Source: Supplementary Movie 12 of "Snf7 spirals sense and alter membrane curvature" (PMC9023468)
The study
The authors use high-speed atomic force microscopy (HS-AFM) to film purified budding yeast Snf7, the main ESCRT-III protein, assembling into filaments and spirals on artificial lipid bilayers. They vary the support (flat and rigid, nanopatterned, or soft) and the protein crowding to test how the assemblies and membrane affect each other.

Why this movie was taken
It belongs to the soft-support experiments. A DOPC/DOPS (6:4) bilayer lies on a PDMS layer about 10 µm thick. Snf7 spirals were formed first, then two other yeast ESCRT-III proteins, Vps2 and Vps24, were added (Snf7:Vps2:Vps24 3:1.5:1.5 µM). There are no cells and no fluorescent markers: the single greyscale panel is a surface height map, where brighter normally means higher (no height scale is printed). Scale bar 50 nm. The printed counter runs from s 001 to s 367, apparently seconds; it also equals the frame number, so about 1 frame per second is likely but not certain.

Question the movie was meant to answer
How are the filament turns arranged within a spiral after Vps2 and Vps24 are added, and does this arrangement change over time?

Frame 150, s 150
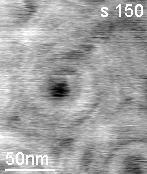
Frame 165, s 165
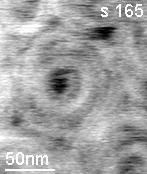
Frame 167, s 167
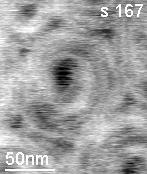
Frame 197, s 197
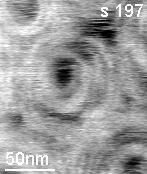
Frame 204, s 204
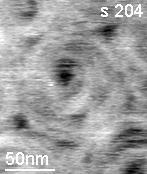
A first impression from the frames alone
The inner end of the spiral relocates in one step and never returns. Seen: at s 166 a hook-like ridge lies between a lower pit and an upper slit. At s 167 the hook is gone, the deepest opening lies about 14 nm nearer the upper flank, the old pit floor is a raised shelf, and the ring's upper arc is about 7 nm further out. Neighbours stay within about 3 nm, and the new arrangement holds to s 367. Inference: with no Vps4 or ATP listed, a strained inner end may have let go, released elastic energy and found new contacts, or lifted out of the membrane plane. A lasting sub-second step in an otherwise fluctuating assembly is the clearest candidate here for stored elastic stress being released.

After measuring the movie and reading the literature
Spiral's central opening jumps sideways and stays there
In one spiral of membrane-remodelling proteins, filmed once, the central opening moved about 13 nanometres sideways between two frames and did not move back in the remaining 200 frames; what caused it is untested.

The cause of this event could not be tested: raw heights, trace and retrace, and tip force are not available, and it happens once, in one spiral.

Snf7, with Vps2 and Vps24, winds into a flat spiral whose innermost turns surround a small pit. Up to frame 166 a hook-like ridge separates a deep lower pit from an upper slit. In frame 167 the hook has gone, the deepest point is 13 nm away at the upper flank, and the old pit floor is raised. None of 166 frames before and 201 after overlap in pit position. The core correlation across the boundary is the lowest of 365. The first reader's observation stands.

Several measurements qualify it. The pit was already creeping over frames 163-166, after a whole-frame disturbance at 162-163. At the step itself, regions outside the core also change more than usual (rank 4 and 8 of 365), nearby holes shift by up to about 4 nm, and the edge-cut upper-left pit darkens. A tip-driven nudge is a live trigger. A pure artefact is less likely: lower and right crests of the inner ring stay while the upper crest moves out about 8 nm, fine contrast is unchanged, and the averaged far field is ordinary. 'Sub-second' is not established, since Methods give 0.2-1 frame per second.

The paper's main result is that inner turns suddenly drop out of plane (Fig 8). Movie 17, with the same proteins, shows a depth step of -44 grey with 1 nm of sideways shift; here depth is flat and the shift is 13 nm. That contrast is not clean. Buckling in Movie 13 came with 8 nm of sideways shift, a later noisy 14 nm excursion there had no depth change, and the opening here does grow. The simplest account is that the innermost partial turn slid or swung across the lumen; translation and a turn of about 160 degrees fit nearly equally. Elastic release is an inference from the paper's model.

The source cites Movie 12 only for filament packing, and Fig 7e shows both sides of the step without comment. Five other movies gave no clear repeat, but only Movie 17 is a firm negative. Two obvious HS-AFM papers were not retrievable.

It is a real single event and a probable variant of the inner-turn instability already reported. More spirals with raw heights would decide whether in-plane switching is separate.

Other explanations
1. Out-of-plane buckling of part of the inner turn, off-centre (about 20%). For: hook vanishes, opening enlarges, same proteins and support, sudden; Movie 13's buckling also shifted 8.2 nm sideways. Against: darkest-60 depth unchanged and old pit rises; Movie 17's event is -44 grey with 1.0 nm shift. Note that this same spiral did deepen without moving at frame 58 (-41 grey, 1.3 nm), which could be buckling or a contrast change.
2. Loss or gain of a short inner filament piece (about 15%). For: hook vanishes and free subunits are present. Against: old pit fills as hook site empties, core brightness flat.
3. Artefact: tip change, re-alignment, missing frames (about 10%). For: low single-frame correlations outside the core, 3-4 nm hole shifts, upper-left pit darkening. Against: 20-frame far field ordinary, ring crests fixed, lower-right and upper-right pits unchanged in depth.
Separate question, trigger: tip contact may have pushed a real rearrangement (perhaps 40%, not additive with the above). For: disturbance at 162-163. Untestable here.

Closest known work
Nearest, opened: PMC9023468 (source). Same: sudden, local inner-turn change in Snf7 and Snf7/Vps2/Vps24 spirals on PDMS. Left as new: one event in which the opening moves sideways with no deepening.
PMC11919738 (Vipp1, opened, passages): fast AFM of spirals whose inner turns rise, close into a ring and detach; different protein, upward ring formation.
PMC6663469 (opened, passages): proposes weak charge contacts let ESCRT-III strands slide along each other; no time-lapse of an inner end in passages read.
PMC10538557 (Vps60, opened, passages): some rings with one inward-curled tip, static images.
PMC9612822, PMC6806514 (abstract openings only): models of staged geometry change.
Searches for the original loaded-spring HS-AFM paper and the Vps4 subunit-turnover paper did not return them, so absence from print is not established.

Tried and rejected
Duplicated or saturated frames: none relevant.
Whole-spiral drift: rejected, lower and right crests and averaged far field stay.
General tip change: not seen in band-limited contrast.
Concentric deepening as sole account: rejected, darkest-60 depth unchanged.
Smaller step near 107 (4.8 nm): follows the contrast excursion around 99-106, no lasting new arrangement.
Block displacement field: partly unusable, several core blocks hit the 6 px limit.
Movie 11 tracking: not evidence; 9-20 nm steps occur in all 9 spirals because the tracker hops between gaps. Its lower-left spiral changes its core, but over 20-30 s with an image-quality change.
Movie 16's 24 nm value is the tracker finding no pit in the flat state.
Neighbour-pit tracking in the main movie also gives large steps at other times (lower-right 8.7 nm at 109, upper-left 11.0 nm at 192), in small, edge-cut pits, so single pit steps in poorly framed pits are not reliable.

